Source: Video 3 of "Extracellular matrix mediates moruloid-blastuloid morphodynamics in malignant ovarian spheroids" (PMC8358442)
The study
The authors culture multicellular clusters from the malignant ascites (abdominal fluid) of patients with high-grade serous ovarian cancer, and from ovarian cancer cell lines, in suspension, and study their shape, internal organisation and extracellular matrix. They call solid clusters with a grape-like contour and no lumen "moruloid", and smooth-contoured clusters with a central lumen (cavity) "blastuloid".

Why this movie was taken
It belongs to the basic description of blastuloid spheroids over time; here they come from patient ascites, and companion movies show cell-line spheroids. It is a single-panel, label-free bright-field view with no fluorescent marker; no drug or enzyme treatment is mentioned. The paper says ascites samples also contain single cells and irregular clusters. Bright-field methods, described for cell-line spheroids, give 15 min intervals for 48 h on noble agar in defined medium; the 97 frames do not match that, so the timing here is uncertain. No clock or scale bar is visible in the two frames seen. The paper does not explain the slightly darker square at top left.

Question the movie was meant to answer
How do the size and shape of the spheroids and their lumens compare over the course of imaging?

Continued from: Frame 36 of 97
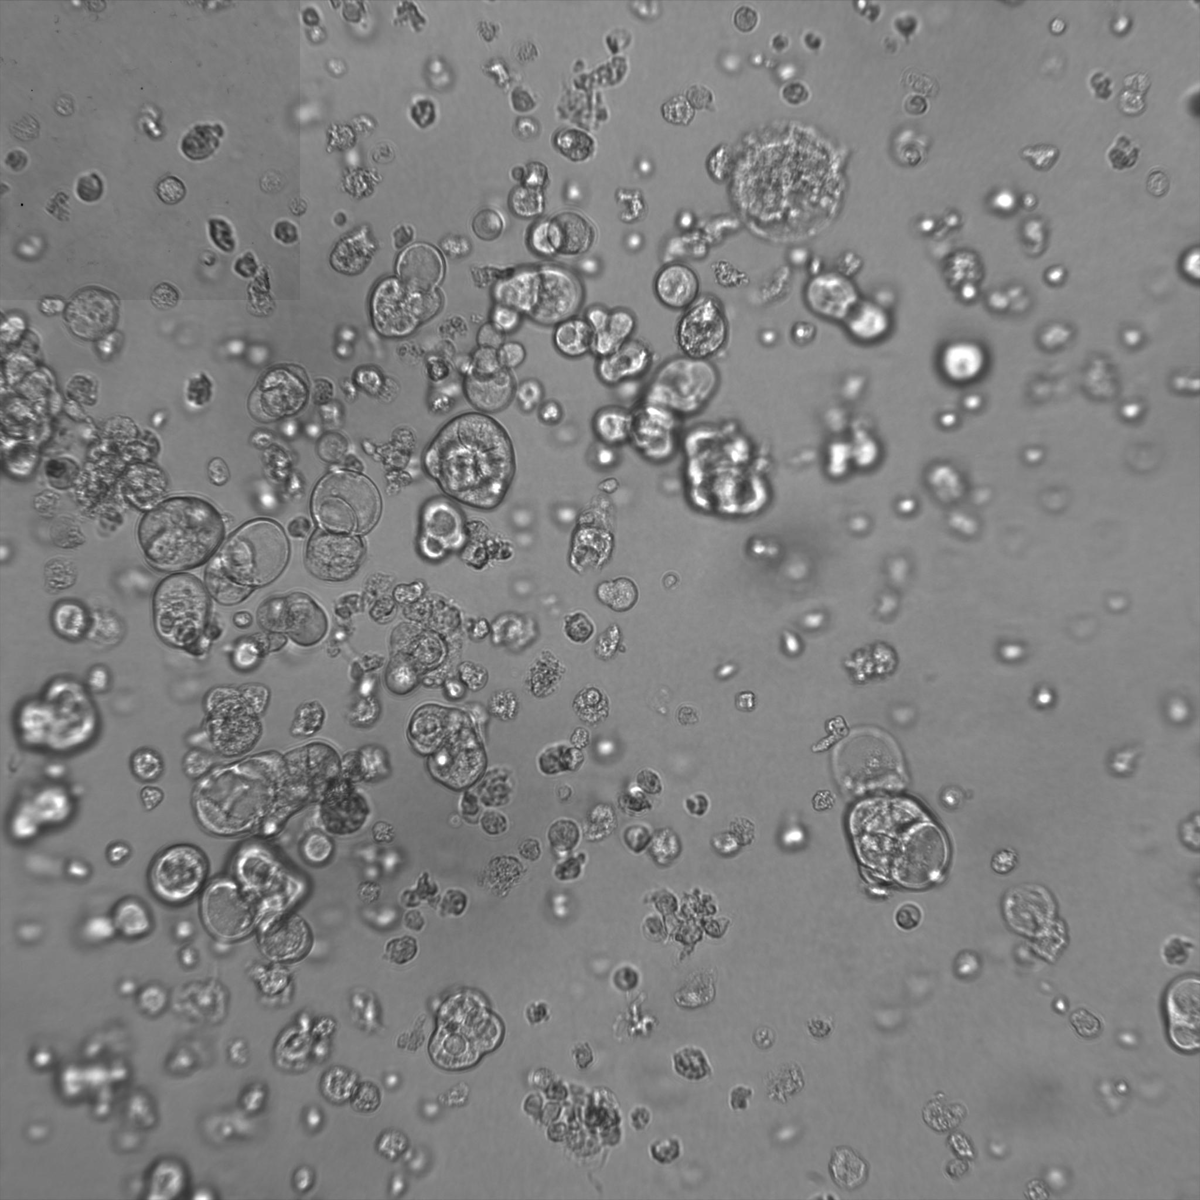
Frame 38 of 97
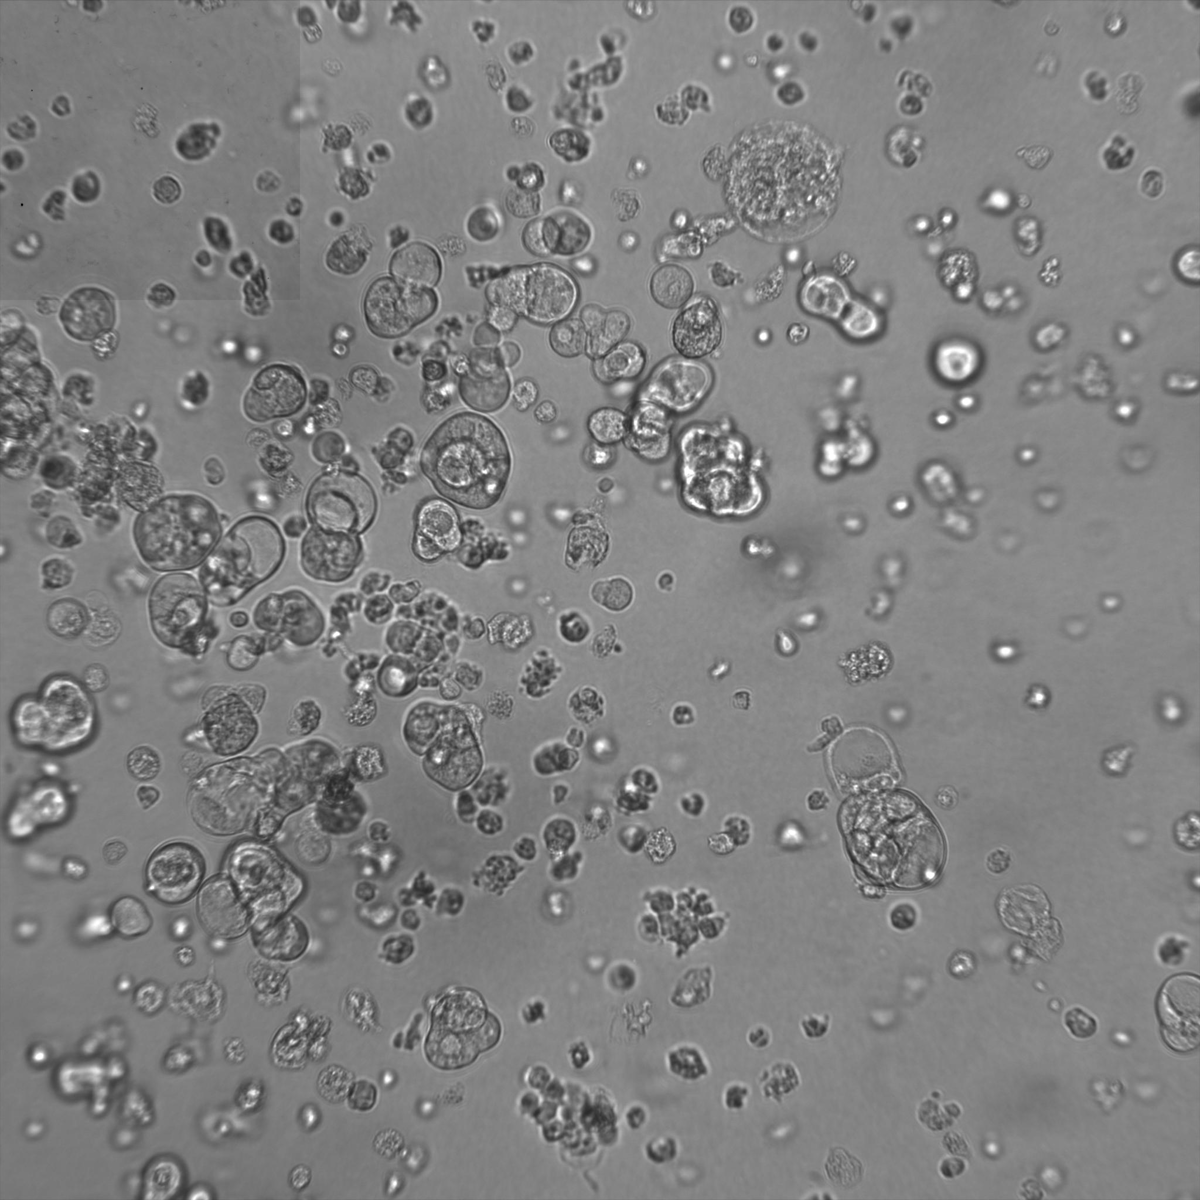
The thick-walled blastuloid candidate still has a cavity: a rounded compartment with a granular edge is clear again near its middle in the first frame and persists in the next, inside a broad, radially seamed wall of unchanged size. Many clusters sharpen together in that same step, so the field has come back into focus rather than the lumen reopening.

The large sparse-side sphere has nearly stopped shrinking. Its width falls little, and its dome stays rounded over a contact now lined by small rounded bodies, possibly blebs or cells at the base. Its leak may have slowed or resealed, letting the envelope hold its remaining fluid, while the partner still does not swell.

On the crowded side, the clear sphere's inclusion becomes a compact, sharply edged lens at constant diameter. The elongated neighbour keeps its clear oval beside more distinct granular cells. Refocusing could produce both, so neither shows new bulging or filling.

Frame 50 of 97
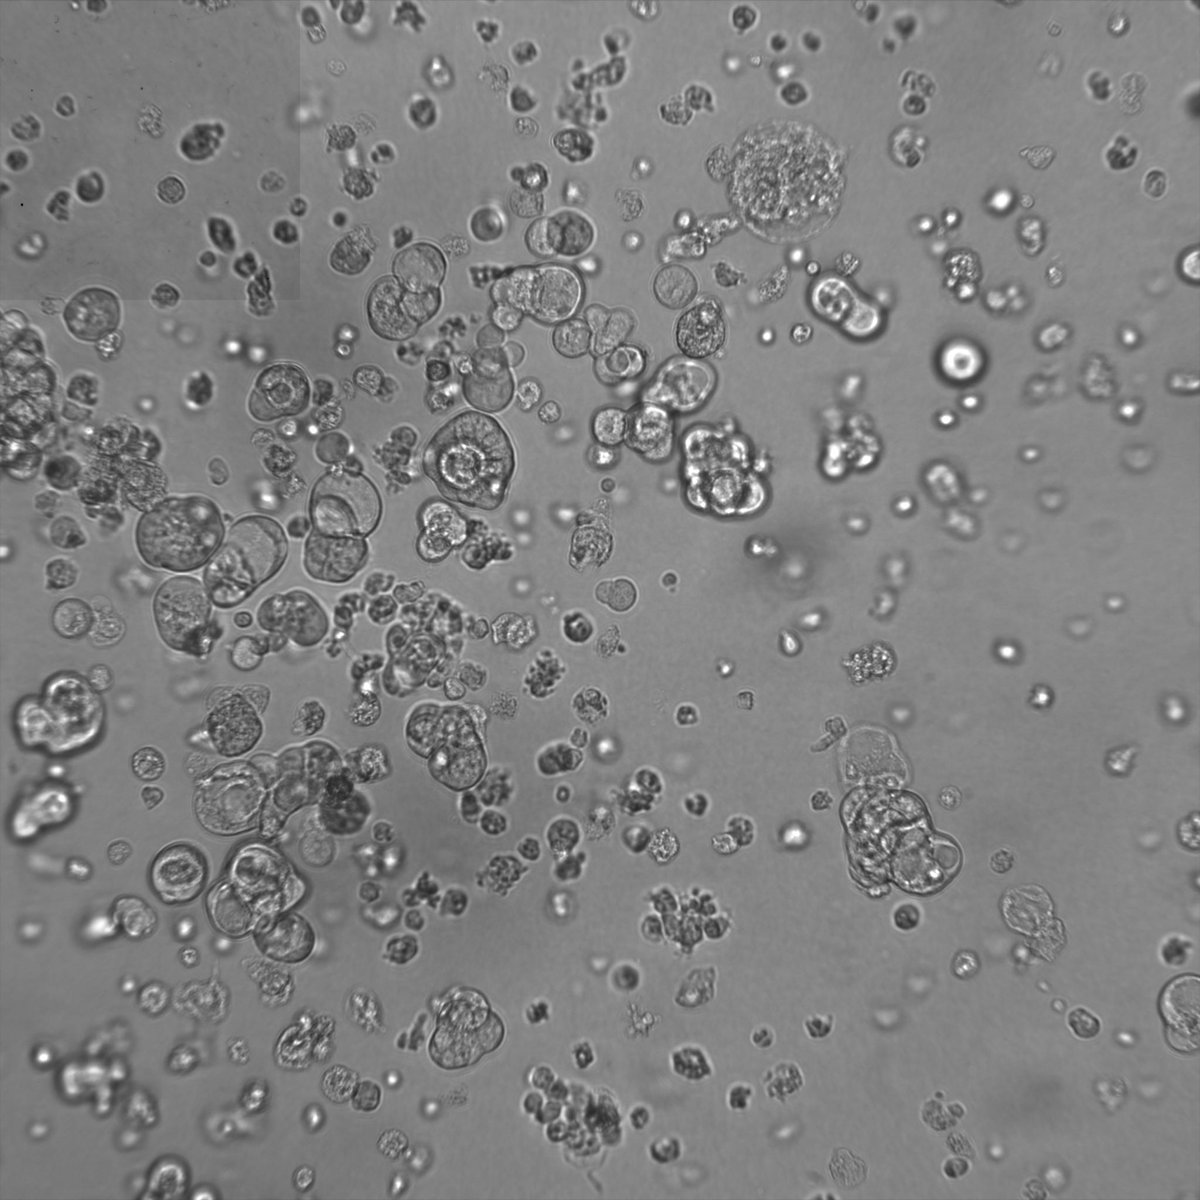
Several fluid compartments collapse in this interval, some abruptly. In the lower crowded cluster, the pale rounded body loses about a third of its reach from one frame to the next, early on, then slowly widens over about ten frames to its former size with a smooth, double-edged wall. A sudden leak followed by slow refilling, by ions drawing in water, fits this asymmetry. Rolling would hardly give it, since attached neighbours stay put. Collapse with gradual recovery is known in OVCAR3 blastuloids (PMC12590526).

The sparse-side granular partner loses its large clear compartment over about two frames and becomes granular throughout. A notch then appears, and a rounded lobe carrying a small clear compartment stands out. Fluid escape, then local bulging where contraction or adhesion is weaker, could explain both steps. The attached dome no longer shrinks but looks more granular. A small two-part body beside the thick-walled candidate also fills its clear compartment with granular material.

The thick-walled blastuloid candidate itself keeps its size and granular cavity throughout, with sharper radial seams, strengthening the case for a persistent lumen. The crowded-side clear sphere repeats its inward bulging at steady diameter.

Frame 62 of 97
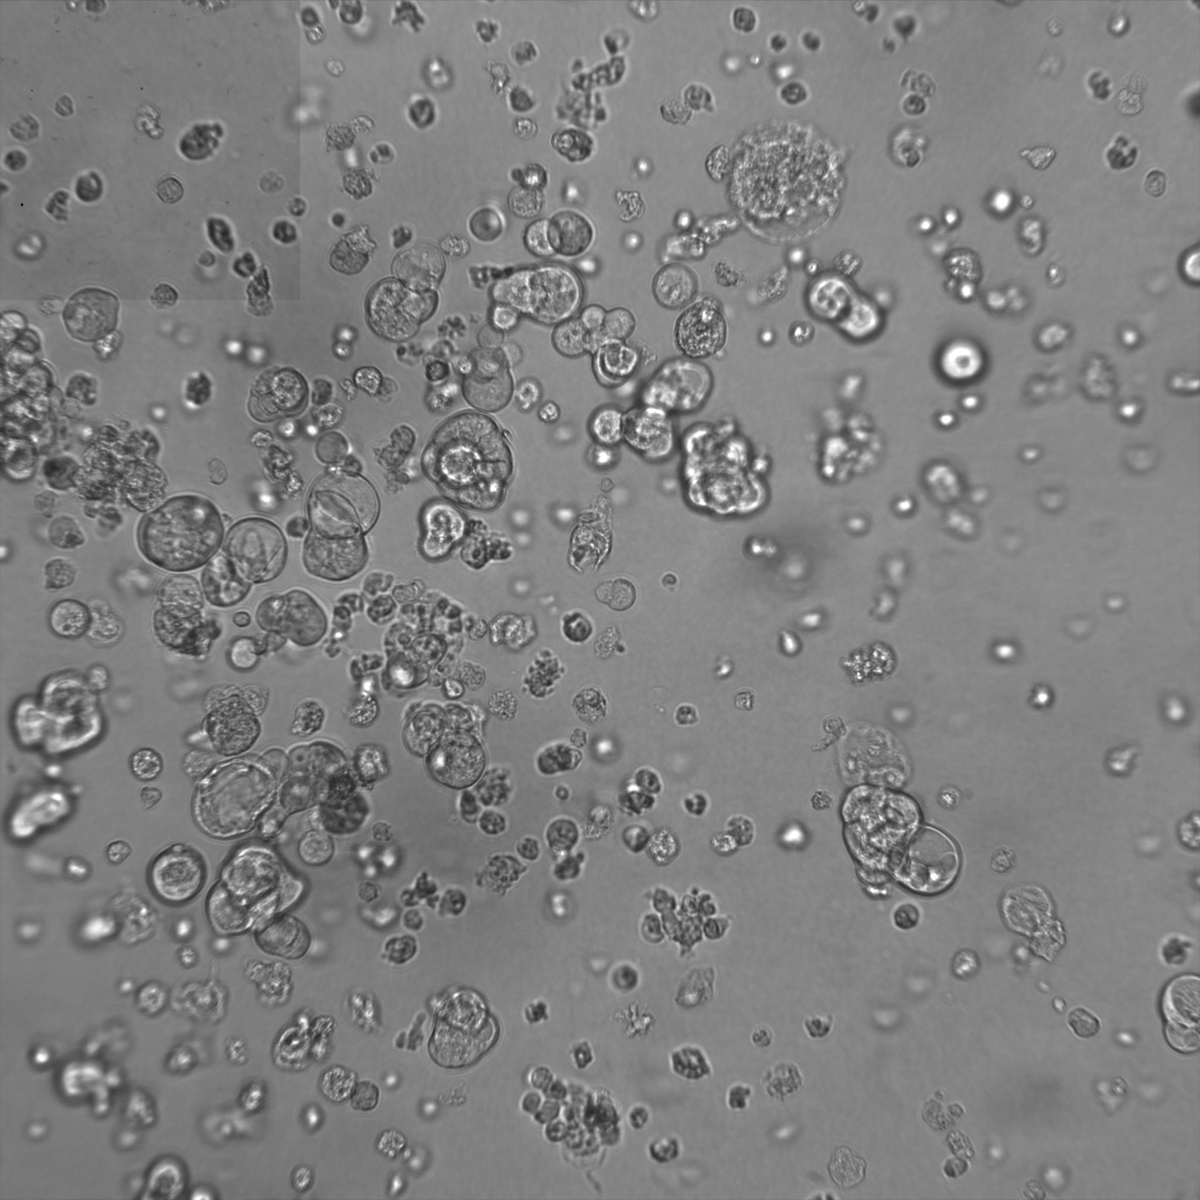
Several smooth bodies are failing or splitting while others hold or gain fluid, so the population is diverging. In the crowded elongated body, the clear and granular parts draw apart about midway through the interval, with a brief side lobe, and end as two rounded, touching bodies. Cortical tension probably rounds each part as shared contact is lost, so the earlier smoothing was not completed fusion.

Just below it, a smooth oval roughens within one or two frames at about the same time and shrinks to a granular remnant. Envelope rupture, perhaps with cell death, fits this better than turning. The clear sphere on an upper pair ends fainter and crossed by folds, but it keeps its reach and its attachment, so rupture is not shown there.

On the sparse side, the partner's lobe rounds into a clear, thin-walled sphere in the last frames, probably by fluid entry, while the old dome frays. The inner compartment of the lower crowded body keeps broadening, consistent with refilling.

The thick-walled blastuloid candidate keeps its size and cavity, although its seams fade, so its wall appears more durable than these thin envelopes.

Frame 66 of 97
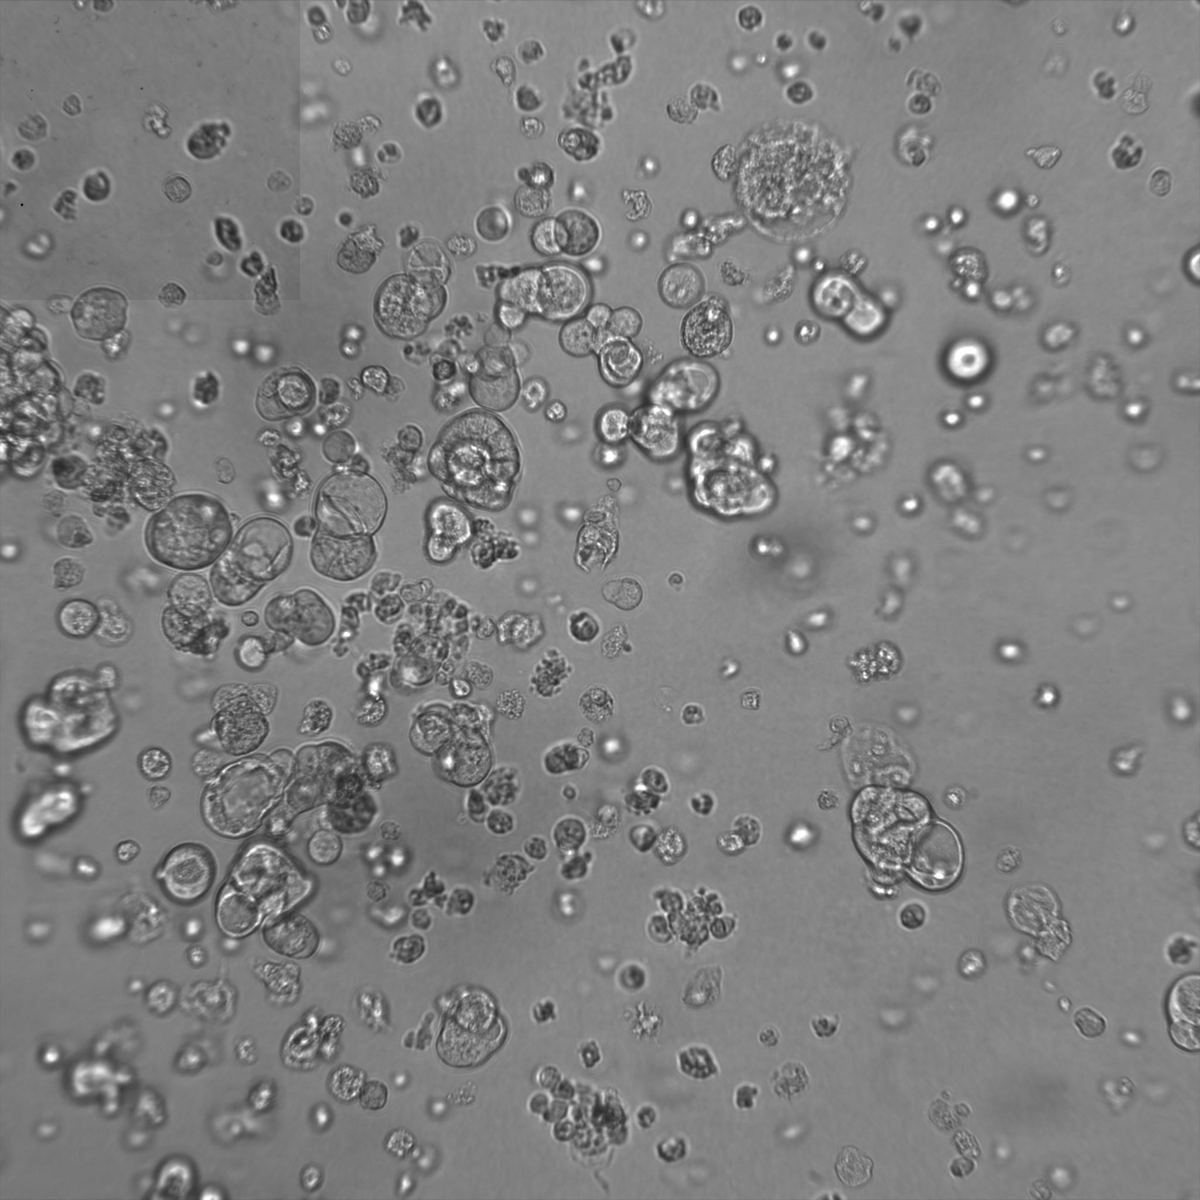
Thin-walled bodies keep exchanging shape and contact, and one separation seems to reverse. The crowded-side clear and granular pair I described as splitting gains a round inclusion in its clear part, then draws back into one elongated outline as its cleft shallows. It had therefore not separated for good; renewed spreading of the contact could explain this, as could turning.

The neighbouring clear sphere's lens-like inclusion briefly enlarges, then flattens to an oblique seam with little change in diameter, another round of the bulging cycle. In the lower cluster, the double-edged body dips slightly and then recovers its width, so its refilling has reached a plateau where leakage and inflow roughly balance. On an upper pair, folds or partitions cross the clear sphere, but it does not clearly shrink, so they may be reshaped membrane or cells inside rather than fluid loss.

The newer sparse-side sphere becomes a narrower oval, but its outer edge barely retreats while the granular partner covers more of its base, so overlap or broader adhesion fits better than deflation. The thick-walled blastuloid candidate keeps its size and cavity.

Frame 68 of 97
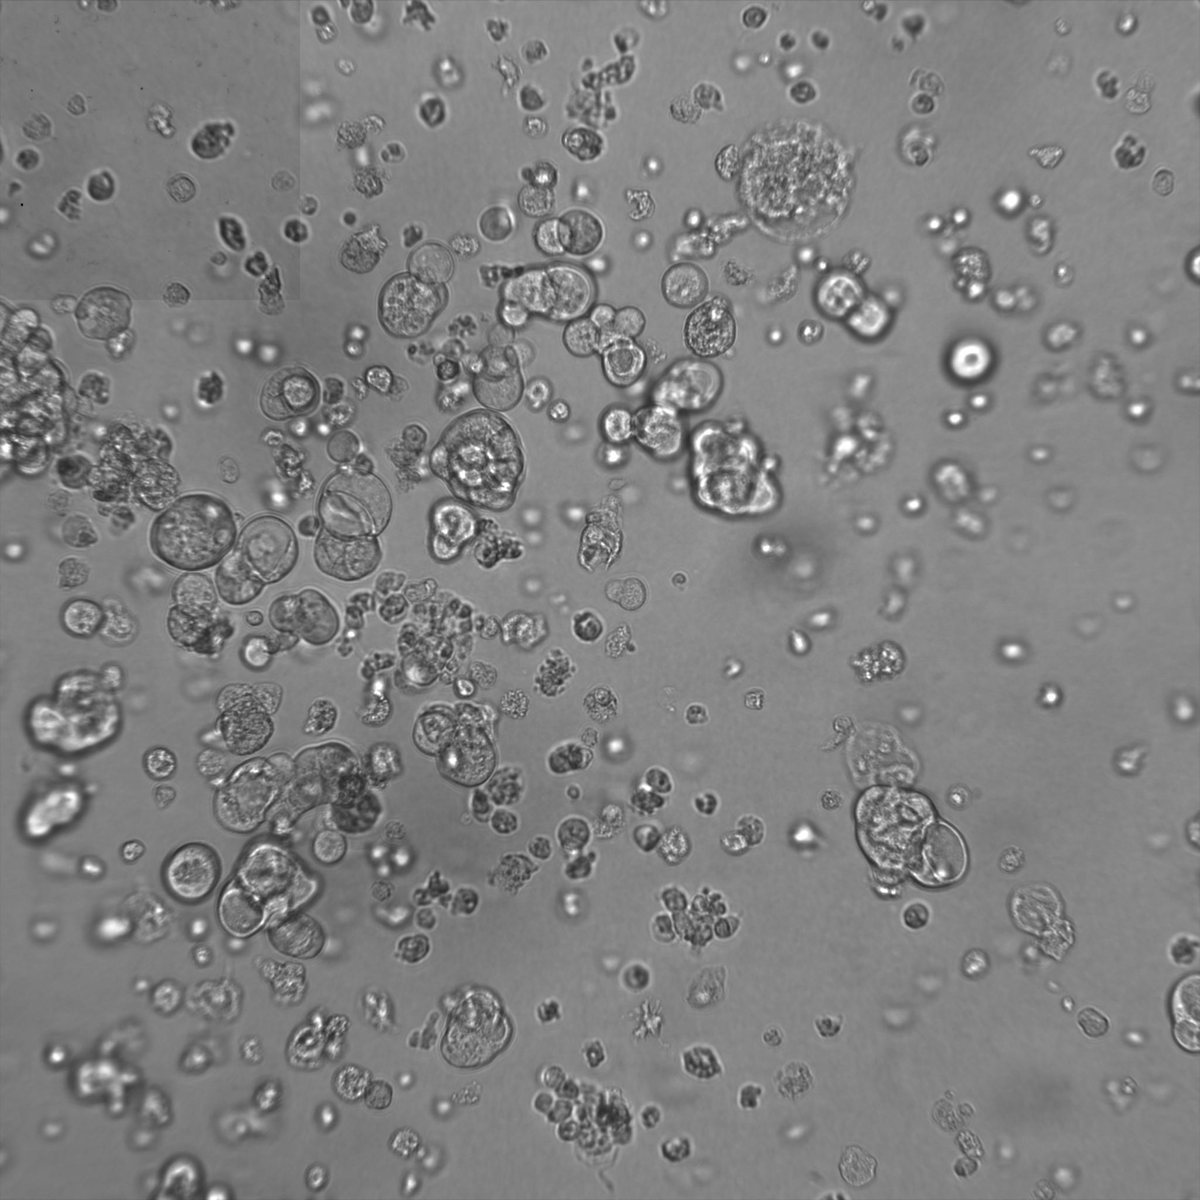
The lower crowded cluster's double-edged body loses fluid again, and quickly: it barely changes at first, then in the last step its smooth outer edge pulls in and its reach drops by roughly a seventh, leaving a ragged granular rim. A brief breach of the envelope or its junctions fits this slow broadening followed by sudden shrinkage. The same body has collapsed abruptly before, and its neighbours do not move with it, so rolling is unlikely.

The crowded-side elongated body rounds up once more into a clear, smooth oval and a granular partner with a deeper cleft, while its inclusion fades. Its renewed joining was also temporary, so contact and cortical tension probably compete here without fusion. In the neighbouring clear sphere, the oblique seam opens into a lens without loss of diameter, continuing the bulging cycle.

The sparse-side sphere keeps most of its size as granular material covers more of its base. The thick-walled blastuloid candidate also holds its size. Its central ring becomes patchy as the field again slips slightly out of focus, so this is not evidence of closure.

